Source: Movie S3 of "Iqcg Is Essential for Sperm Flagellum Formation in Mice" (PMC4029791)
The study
The authors made Iqcg knockout mice with a gene-trap cassette and examined sperm development and fertility. Because Iqcg is also expressed in tissues that carry motile cilia, such as trachea and oviduct, they examined cilia there too.

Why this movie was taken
It is the wild-type control for the trachea, to be compared with a separate movie of knockout trachea; a matching pair was made for the oviduct. Trachea was isolated in DMEM preheated to 37°C, cut into small pieces and filmed in vitro on an inverted phase contrast microscope (Nikon Eclipse Ti) with a colour digital camera. There is one panel, with no fluorescent marker or stain described, so colours do not report any molecule. The frames carry no labels, clock or scale bar, and the paper does not identify individual structures in them. Frame interval and magnification are not stated; about half of the 731 frames in the file are repeats.

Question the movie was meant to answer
Do the cilia of wild-type trachea move in vitro, and if so, how and where along the tissue?

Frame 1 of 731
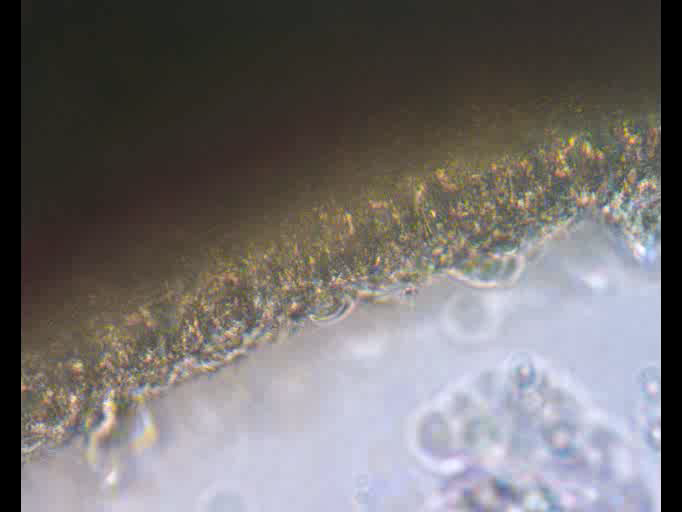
This is the cut edge of a wild-type mouse trachea, with its lining epithelium probably facing the clear medium. In mouse trachea generally, multiciliated cells sit among secretory club cells, with basal cells beneath. Each multiciliated cell carries a few hundred 9+2 cilia. Axonemal dyneins burn ATP to slide neighbouring doublet microtubules, and the nexin links and the regulatory complex help turn that sliding into bending. Neighbouring cilia beat many times per second, slightly out of phase, and sweep mucus toward the larynx. Iqcg encodes a calmodulin-binding protein whose algal counterpart belongs to that regulatory complex, so this control asks what beating looks like with the gene intact.

The explant keeps a continuous, densely granular tissue border, backed by tissue too thick to transmit much light. A thin, uneven rim follows much of the free surface and could include cilia, but single shafts are not resolved. Smooth domes bulge from the surface; they may be club-cell apices or blebs from cells stressed by cutting. Rounded bodies and a clump lie free in the medium, probably shed cells and debris, which could reveal flow if they move. One still frame cannot show whether the cilia are beating; that needs change along the rim between frames.

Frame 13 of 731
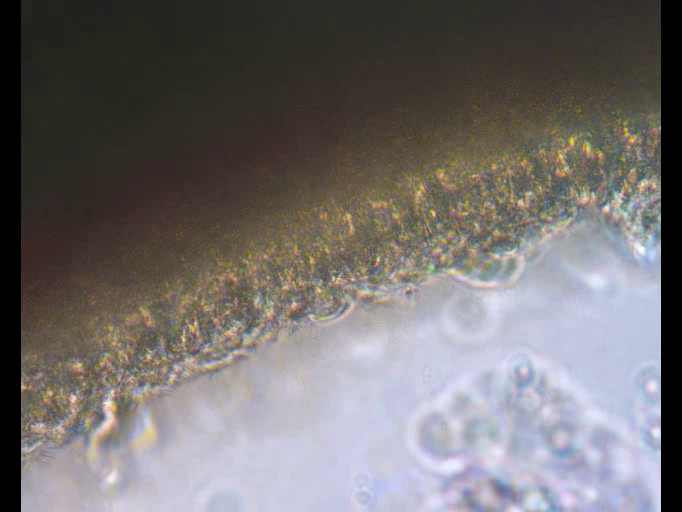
Cilia are already beating on parts of this epithelium. The rim just beyond the protruding stubs is redrawn between successive distinct images, its crest switching between a smooth and a broken profile. The same quick, local change marks the rim near the smaller dome, a spot in the granular layer beside the larger dome, and a notch at the far upper end. Intervening rim changes several-fold less, so neither compression clearing after the first frame nor shaking of the whole explant explains it. Dynein-driven bending in separate groups of multiciliated cells would. In mouse airway at 37°C, cilia beat at about 19 times per second (PMC9178357), so single strokes are probably undersampled here.

Fine, hair-like shafts stand off the border at the far lower end. They become visible as the compression clears, so the cells did not just extend them. They stay sharp and in place, so this tuft is not visibly beating.

The domes keep their shape, so no blebbing is under way. The shed clump stays put, but it may be settled or too heavy to report flow.

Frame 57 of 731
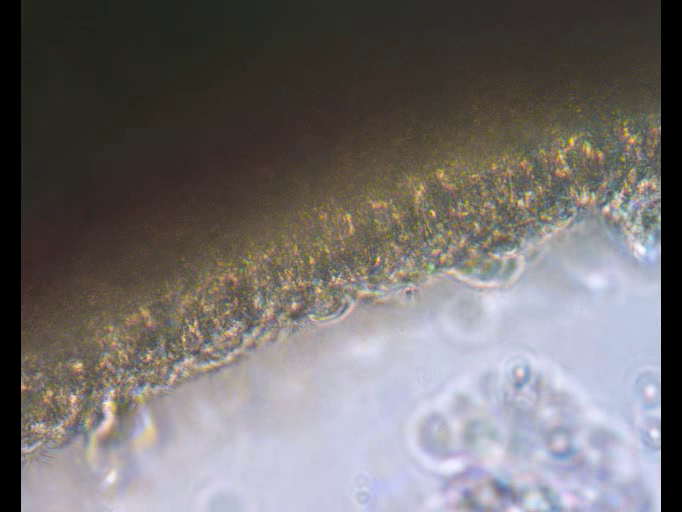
The ciliated patches keep beating while the tissue between them stays still. The crest beyond the stubs and the rim near the smaller dome change shape from one distinct image to the next, without a trend, and the spot beside the larger dome and the upper-end notch do so more weakly. Such quick reversals in fixed places fit repeated ciliary bending, not movement of the cell apices along the rim.

The tuft at the far lower end does not take part: its fine shafts keep their slant within a few degrees and stay sharp, which beating cilia would not. They may be immotile or stuck cilia, or strands of mucus.

The domes keep their outlines. In the medium, the clump holds its place while the small body over it, a rounder body beside it and the neighbouring pair creep slightly away from the epithelium. That is too little yet to separate flow from Brownian wandering. The pale sphere near the epithelium stays put.

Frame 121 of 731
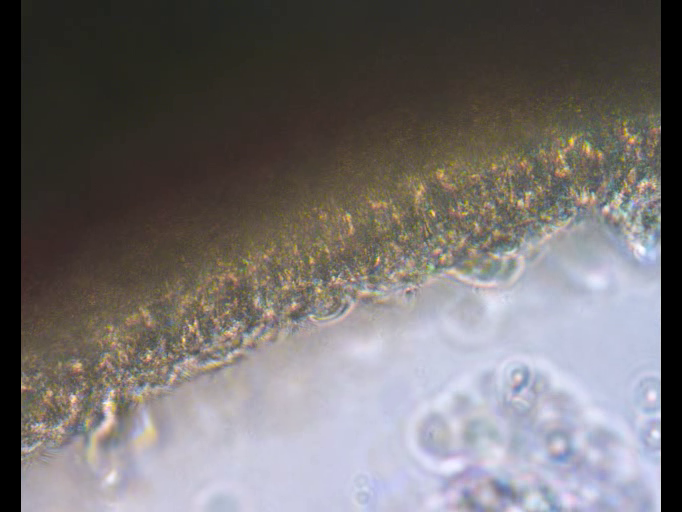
Beating continues in the same patches and now shows a rhythm. Beyond the stubs and near the smaller dome, the pattern returns about every 2.3 distinct images. At the upper-end notch it returns about every 2.5. A repeating cycle is what dynein-driven beating should give, whereas compression flicker has no preferred rhythm, and the quiet rim and cell layer show none. The true rate may be higher, because beats faster than the sampling fold down to a lower apparent rate. For the same reason, stroke direction stays unknown. Since all patches are sampled alike, unequal apparent rhythms mean the patches beat independently.

The tuft at the far lower end keeps its slant, so it still shows no beating.

The domes neither grow nor retract. The small body over the clump and the rounder body beside it creep a little farther from the epithelium, while the clump stays put. A tiny dark speck hovers just off the larger dome. The pale sphere stays in place.

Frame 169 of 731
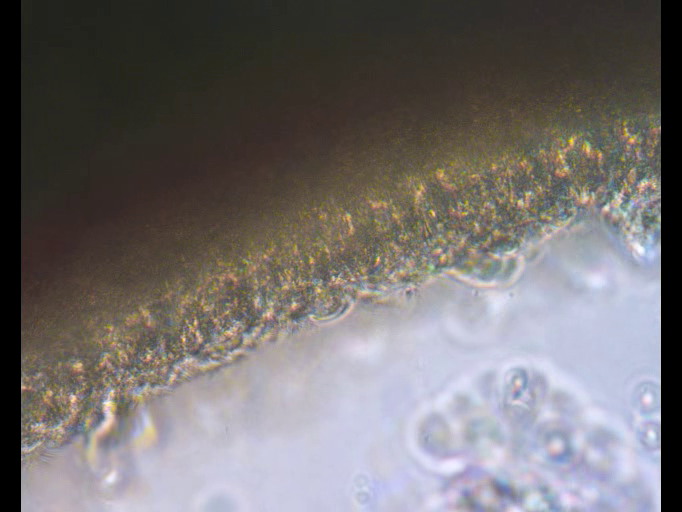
The patches of beating cilia carry on unchanged, and two tiny specks beside the larger dome now offer a test of local flow. The crest beyond the stubs and the rim near the smaller dome still flip between shapes at each distinct image, while the intervening rim and the dome hold still. One dark speck, faint before, has sharpened, and a second appears near the dome's other side. Both linger and jitter without a steady path, so Brownian motion or drift into the focal plane would be enough. Flow from cilia beating nearby could stir them too.

In the medium, the small body over the clump changes its tilt, while the rounder body beside it and the neighbouring pair creep slightly toward the far lower end. The clump itself stays put.

The far-end tuft keeps its slant and shows no beat. The domes keep their shape, so the cells are not visibly blebbing further.

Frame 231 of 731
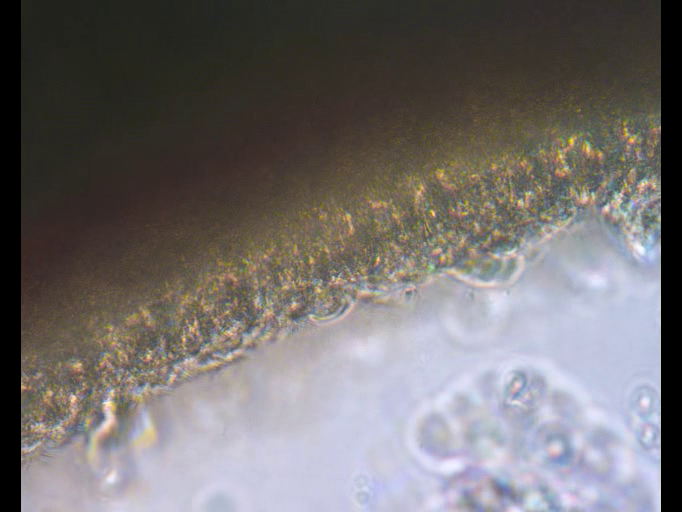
Cilia beyond the stubs are plainly beating: the crest of this rim is reshaped in every distinct image, from a smooth band to a stepped one and back. The rim near the smaller dome flickers in the same way, as do the spot beside the larger dome and the upper-end notch. The granular tissue just behind the crest changes as well, probably because ciliated surfaces also lie above or below the sharp edge, or because the beat rocks the cells. The cell layer farther away stays still. Stroke direction and true rate remain unknown at this sampling.

The tuft at the far lower end stays at a fixed slant, so its shafts are not visibly beating.

One speck beside the larger dome begins to move along the dome's edge toward the far lower end, while the other shifts less. The rounder body beside the clump and the neighbouring pair creep the same way and away from the epithelium. These steps are small, but their shared direction hints at a weak current. The domes are stable.

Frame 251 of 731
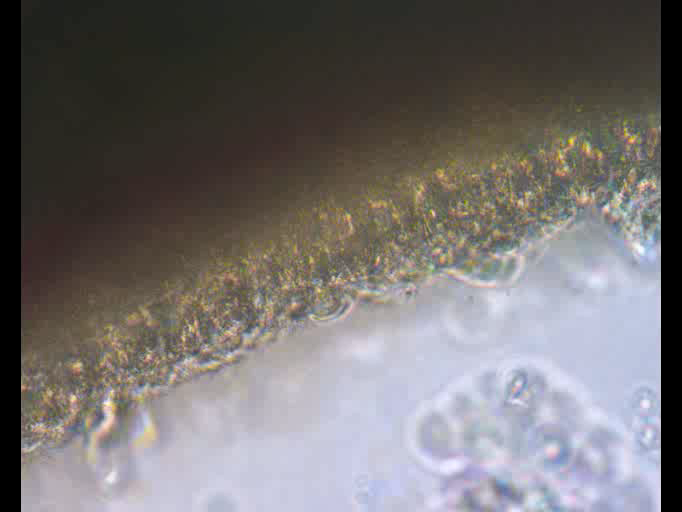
The same patches go on beating, with no sign of slowing. The crest beyond the stubs and the rim near the smaller dome keep changing shape at each distinct image, by many times more than the quiet rim beside them, so this is not image flicker. No stroke direction or wave along the rim can be read.

The far-end tuft holds its slant through most of the interval. At the end its shafts nearly vanish, but coarse compression returns at that moment, so this is not evidence that cilia flattened or were lost. The pale sphere fades for probably the same reason.

The specks remain beside the larger dome and the shed clump holds its place. Over so short a stretch the free bodies move too little to show flow. The domes keep their outlines, with no visible new blebbing.

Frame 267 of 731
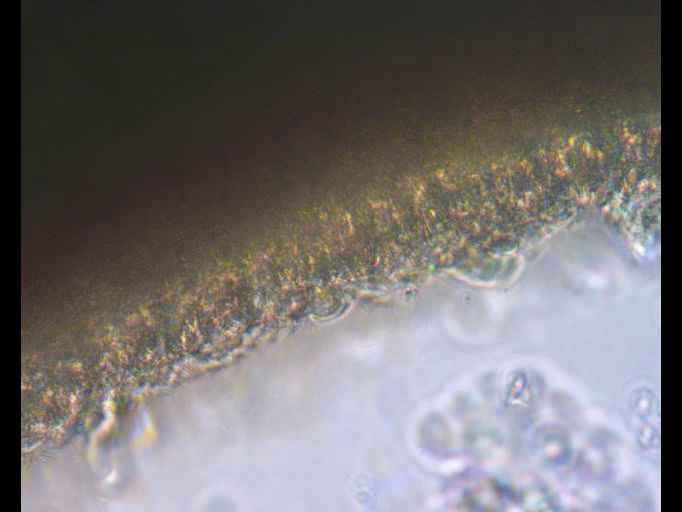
Beating resumes its clear appearance as the coarse compression lifts, in the same places as before. The crest beyond the stubs and the rim near the smaller dome change shape between successive distinct images, and the spot beside the larger dome and the upper-end notch flicker more weakly. The beating is thus patchy, with still rim and smooth domes between. That fits the airway's usual mix of multiciliated and secretory cells, though cutting damage could also leave bare or silent stretches.

The tuft at the far lower end is still there: its fine shafts return in the same place and at nearly the same slant, so they were not lost. They show no beat of their own.

One dark speck has moved slightly farther along the edge of the larger dome. The clump holds its place, while the rounder body beside it and the neighbouring pair shift a little toward the far lower end.

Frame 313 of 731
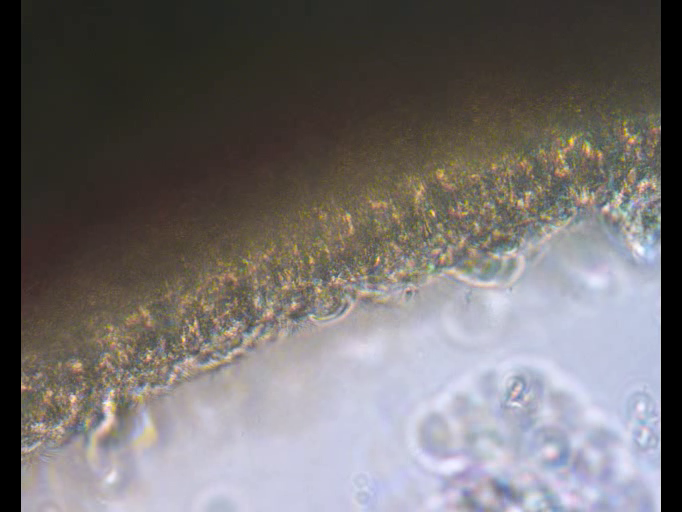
The cilia along the rim beyond the stubs are beating, and their motion may be felt by their neighbours. The crest changes shape at each distinct image. The nearest stub, reaching into the same fluid, keeps its place apart from a very slight quiver at almost the same apparent rhythm, and the tissue edge at the upper-end notch sways more strongly. Both are probably rocked by the beat, or by the fluid it moves. The mid-explant cell layer and the domes show no such quiver, so the whole explant is not shaking. Stroke direction and true rate remain unresolved.

The far-end tuft keeps its posture. A large, out-of-focus outline now appears in the medium beside it.

The small body over the clump, the rounder body and the neighbouring pair all creep a short way outward, and mostly toward the far lower end, while the clump stays put. The specks near the larger dome hardly travel in this interval. The domes keep their outlines.

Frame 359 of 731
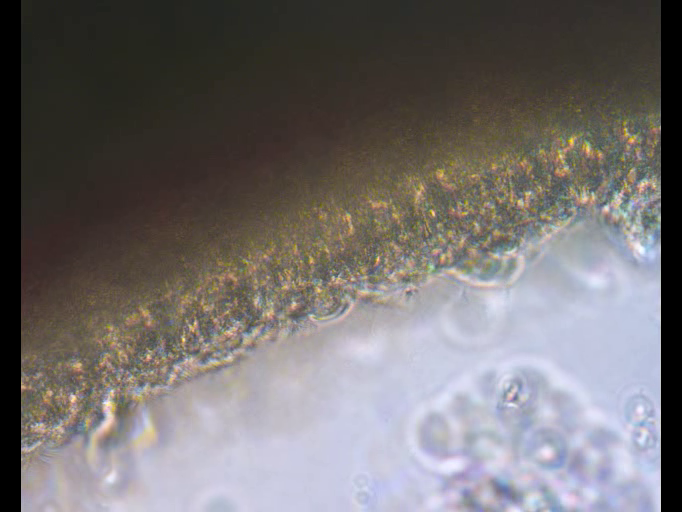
The beating patches are unchanged, and the free bodies now drift together more clearly. The small body over the clump, the rounder body beside it and the neighbouring pair all move a short way toward the far lower end and slightly away from the epithelium, while the clump and tissue stay fixed. One dark speck slips farther along the edge of the larger dome in the same direction, and the other fades, probably leaving focus. A shared direction fits a weak current better than independent Brownian wandering, but does not show that cilia drive it. The body over the clump also turns, as a tumbling shed cell would. The rounded outline around it could be a phase halo.

The crest beyond the stubs and the rim near the smaller dome keep flipping shape. The far-end tuft keeps its slant; an out-of-focus outline moving or spreading past it toward the stubs alters the background, and can make its shafts look bowed. The domes keep their outlines.

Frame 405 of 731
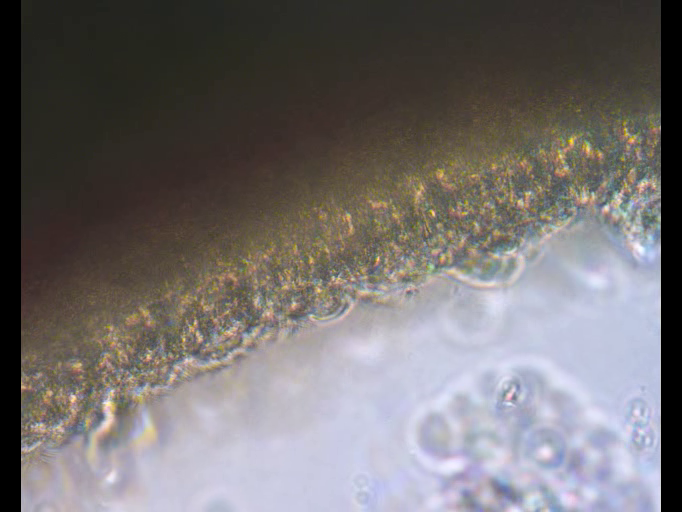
Cilia beat steadily in separate patches, each with its own rhythm. Since about frame 273 the pattern beyond the stubs and near the smaller dome has repeated about every 2.3 distinct images. At the upper-end notch it has repeated about every 2.5, and at the spot beside the larger dome about every 2.1, as in the early part of the movie. Groups of cells are thus keeping their own pace, with no sign of fatigue. Undersampling hides the true rate, stroke direction and any wave within a patch.

The far-end tuft keeps the slant it had at the start of the interval, so it shows neither a stroke nor a recovery from one. The blurred outline in front of or behind it moves farther toward the stubs.

One dark speck moves on along the larger dome's edge toward the far lower end, passing the end of the dome. The bodies near the clump move only slightly, in the same general direction. The domes are stable.

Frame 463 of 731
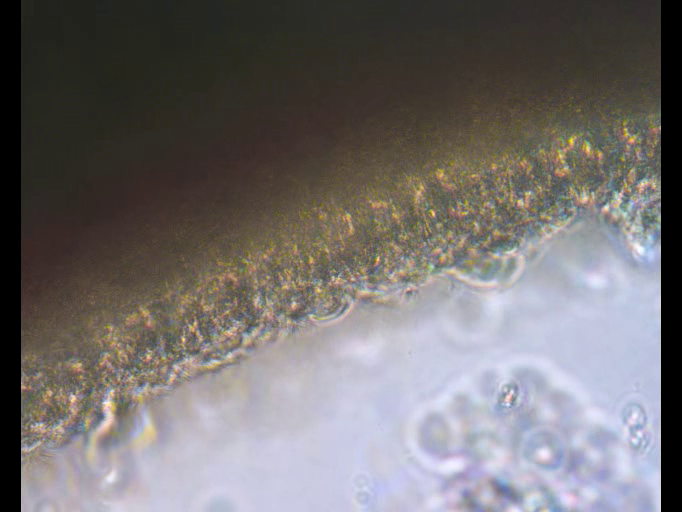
Beating goes on in the same patches, and the weak drift in the fluid continues. The crest beyond the stubs and the rim near the smaller dome are redrawn at each distinct image, while the mid-explant cells and domes stay still. The far-end tuft keeps its short shafts at the same slant and shows no beat.

The pair beside the clump, the rounder body and the small body over the clump all creep a short way toward the far lower end and away from the epithelium, while the clump stays fixed, so stage drift is not the cause. Next to the tissue, one dark speck continues along the rim beyond the larger dome in the same general direction. Beating cilia could drive such a current, but so could slow convection; the frames do not separate them. The blurred outline by the far-end tuft moves or spreads the opposite way, toward the stubs, so the fluid is not simply sliding past as one sheet. A few fine specks become visible in the open medium without a traceable path.

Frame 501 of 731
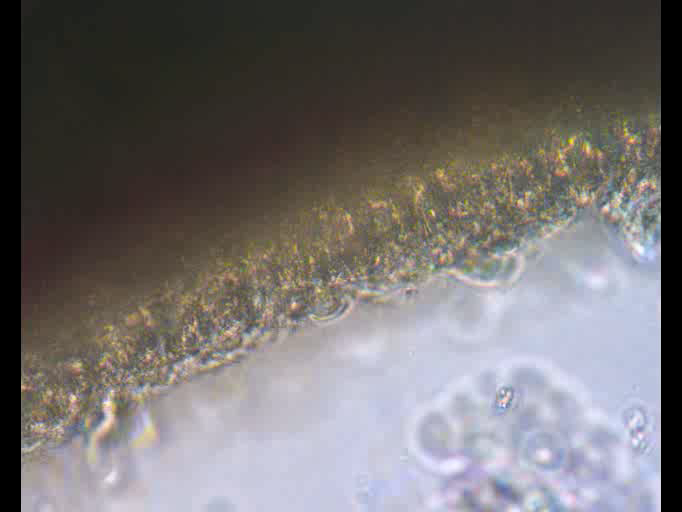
The cilia keep beating beyond the stubs and near the smaller dome, where the rim still changes shape at each distinct image. The spot beside the larger dome and the upper-end notch continue too. The far-end tuft keeps its slant and fades at the end only as coarse compression returns, as it did once before, so this does not show that its cilia were lost.

The fluid still carries particles weakly. One dark speck moves farther along the rim past the larger dome, following the tissue edge. The small body over the clump shifts slightly toward the far lower end as it turns. The rounder body and the pair beside the clump move little. Unequal steps over a short stretch are expected when Brownian jitter rides on a slow current, so they do not rule the current out. The domes keep their outlines, so no new blebbing or swelling is visible.

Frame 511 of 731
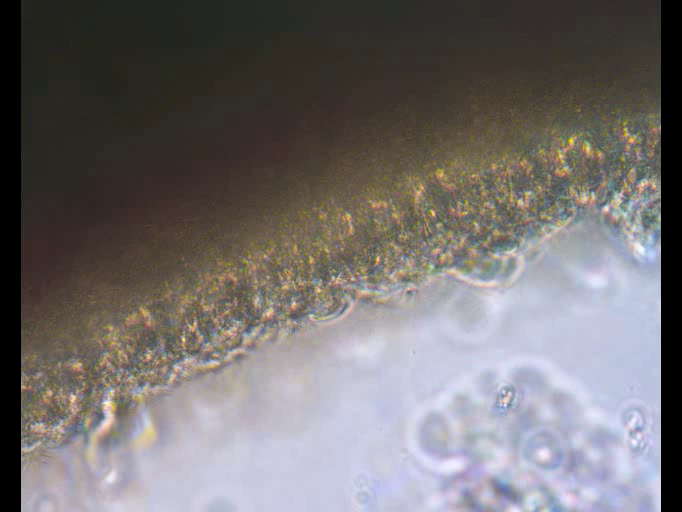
Beating is visible again beyond the stubs as the coarse compression clears. Between successive distinct images the crest switches from one smooth band to a stepped band with a gap and back, while the granular tissue farther behind recovers its sharpness once and then holds still. Repeated reshaping in one place fits groups of cilia bending, whereas recovering image quality would change the rim only once. The rim near the smaller dome changes in the same way. Stroke direction, true rate and any travelling wave cannot be read from this sampling.

The far-end tuft's fine shafts return at the border at the same slant, confirming that they were not lost; they show no beat.

The pair of free round bodies beside the shed clump turns slightly, and the body over the clump barely shifts, so this short interval adds nothing about flow. The domes keep their outlines.

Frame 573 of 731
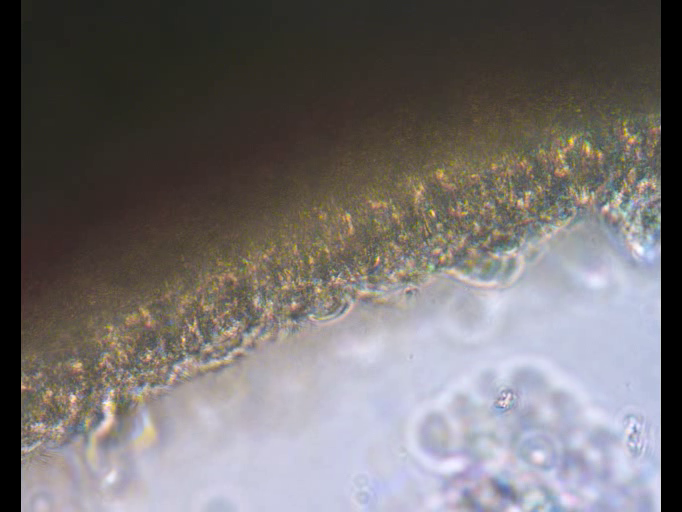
The patches of cilia beat on without visible change: the crest beyond the stubs and the rim near the smaller dome are redrawn at each distinct image, over mid-explant cells that stay still. The far-end tuft keeps its slant, with no stroke.

The bodies in the fluid turn and drift at once. The pair beside the shed clump goes from two distinct, stacked lobes to a narrower, elongated outline, probably by rotating about its own axis, and the body over the clump tilts late in the interval. The rounder body and the pair move a short way outward and toward the far lower end, and the body over the clump slightly so. Tumbling with a shared slow drift fits weak flow with Brownian motion on top. Flow from a few ciliary patches would be expected to fade with distance, so slow motion this far out is compatible with vigorous beating at the surface, but convection remains possible.

The domes keep their outlines.

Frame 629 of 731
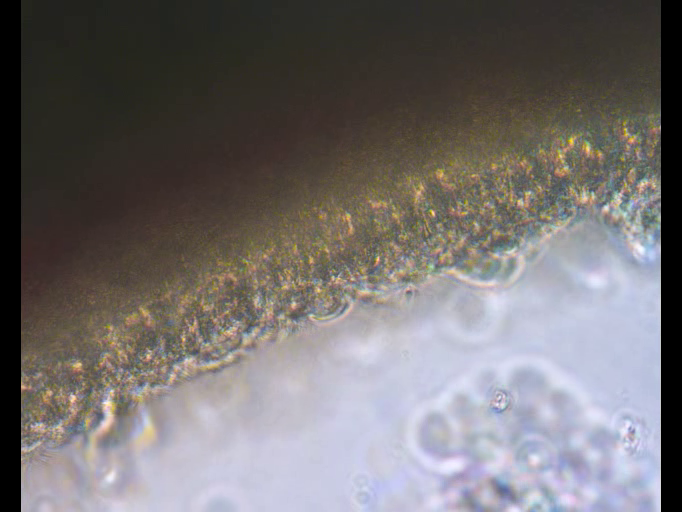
The shed bodies drift together, while the ciliary patches keep beating. The small body over the clump, the rounder body and the pair beside it each creep toward the far lower end, and mostly away from the epithelium, while the clump and tissue stay fixed. This continues the direction of earlier intervals, so a slow current fits better than independent Brownian wandering. Ciliary beating on the explant could drive it, but slow convection would look the same. The body over the clump moves with its free neighbours, which weakens my guess that it might be enclosed in a dying cell.

Beyond the stubs and near the smaller dome, the rim still changes shape at each distinct image. The stroke itself stays unresolved, and so does the link between beat and drift. The far-end tuft keeps the same posture. The domes keep their outlines.

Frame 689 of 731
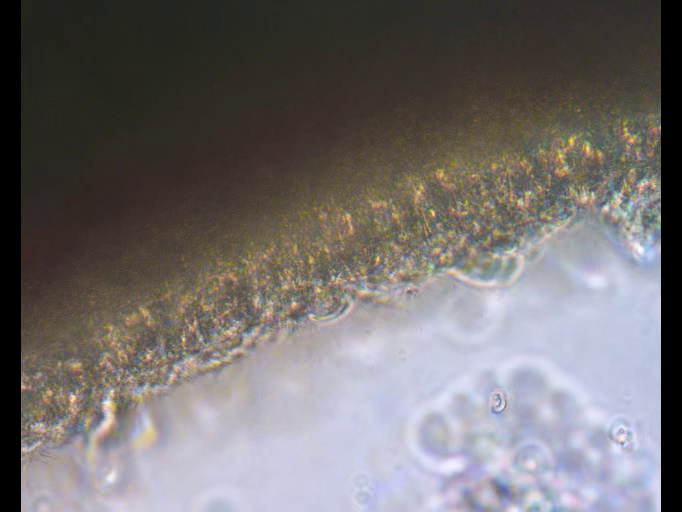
The shed bodies go on drifting together toward the far lower end and away from the epithelium. The small body over the clump moves least, the rounder body and the pair somewhat more, and the clump stays fixed. The pair also shortens from an elongated outline to a rounder one, probably by rotating, and the body over the clump turns to a narrow, ring-like view. Drag near the clump or Brownian motion could explain the unequal steps within one slow current.

The cilia are still beating. The crest beyond the stubs breaks and rejoins from one distinct image to the next, and the rim near the smaller dome also changes, while the mid-explant cells and domes hold still. The far-end tuft stays at its slant with no stroke. Stroke direction and coordination within each patch are still unknown. The domes keep their outlines.

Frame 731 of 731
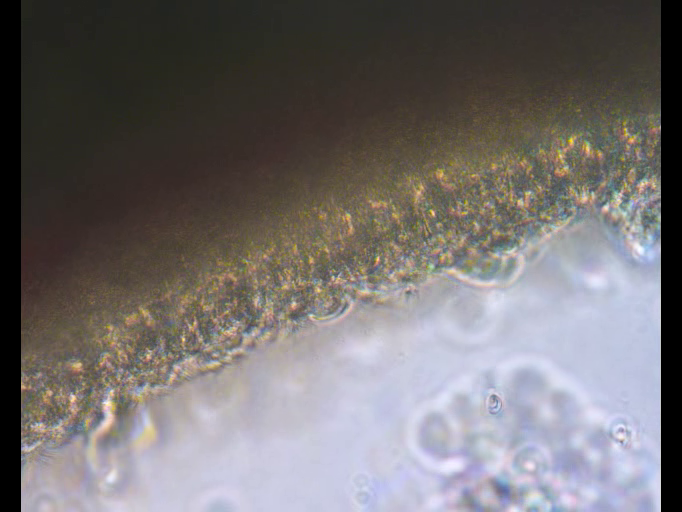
The cilia end the movie as they began, beating in the same separate patches on an otherwise quiet epithelium. The crest beyond the stubs changes as strongly as at the start, and the rim near the smaller dome, the spot beside the larger dome and the upper-end notch are still active. The beat is thus sustained in vitro throughout the recording. Stroke direction, true rate and any wave between cells cannot be read, even from successive distinct images; faster recording would be needed, also for a fair comparison with the knockout. The far-end tuft stays at the border with nearly the same slant and never visibly beats.

The small body over the clump creeps farther toward the far lower end and tilts, the rounder body moves slightly the same way, and the pair barely moves, so the last steps of the drift are uneven. The domes keep their outlines, so these cells have shown no progressive blebbing during the recording.

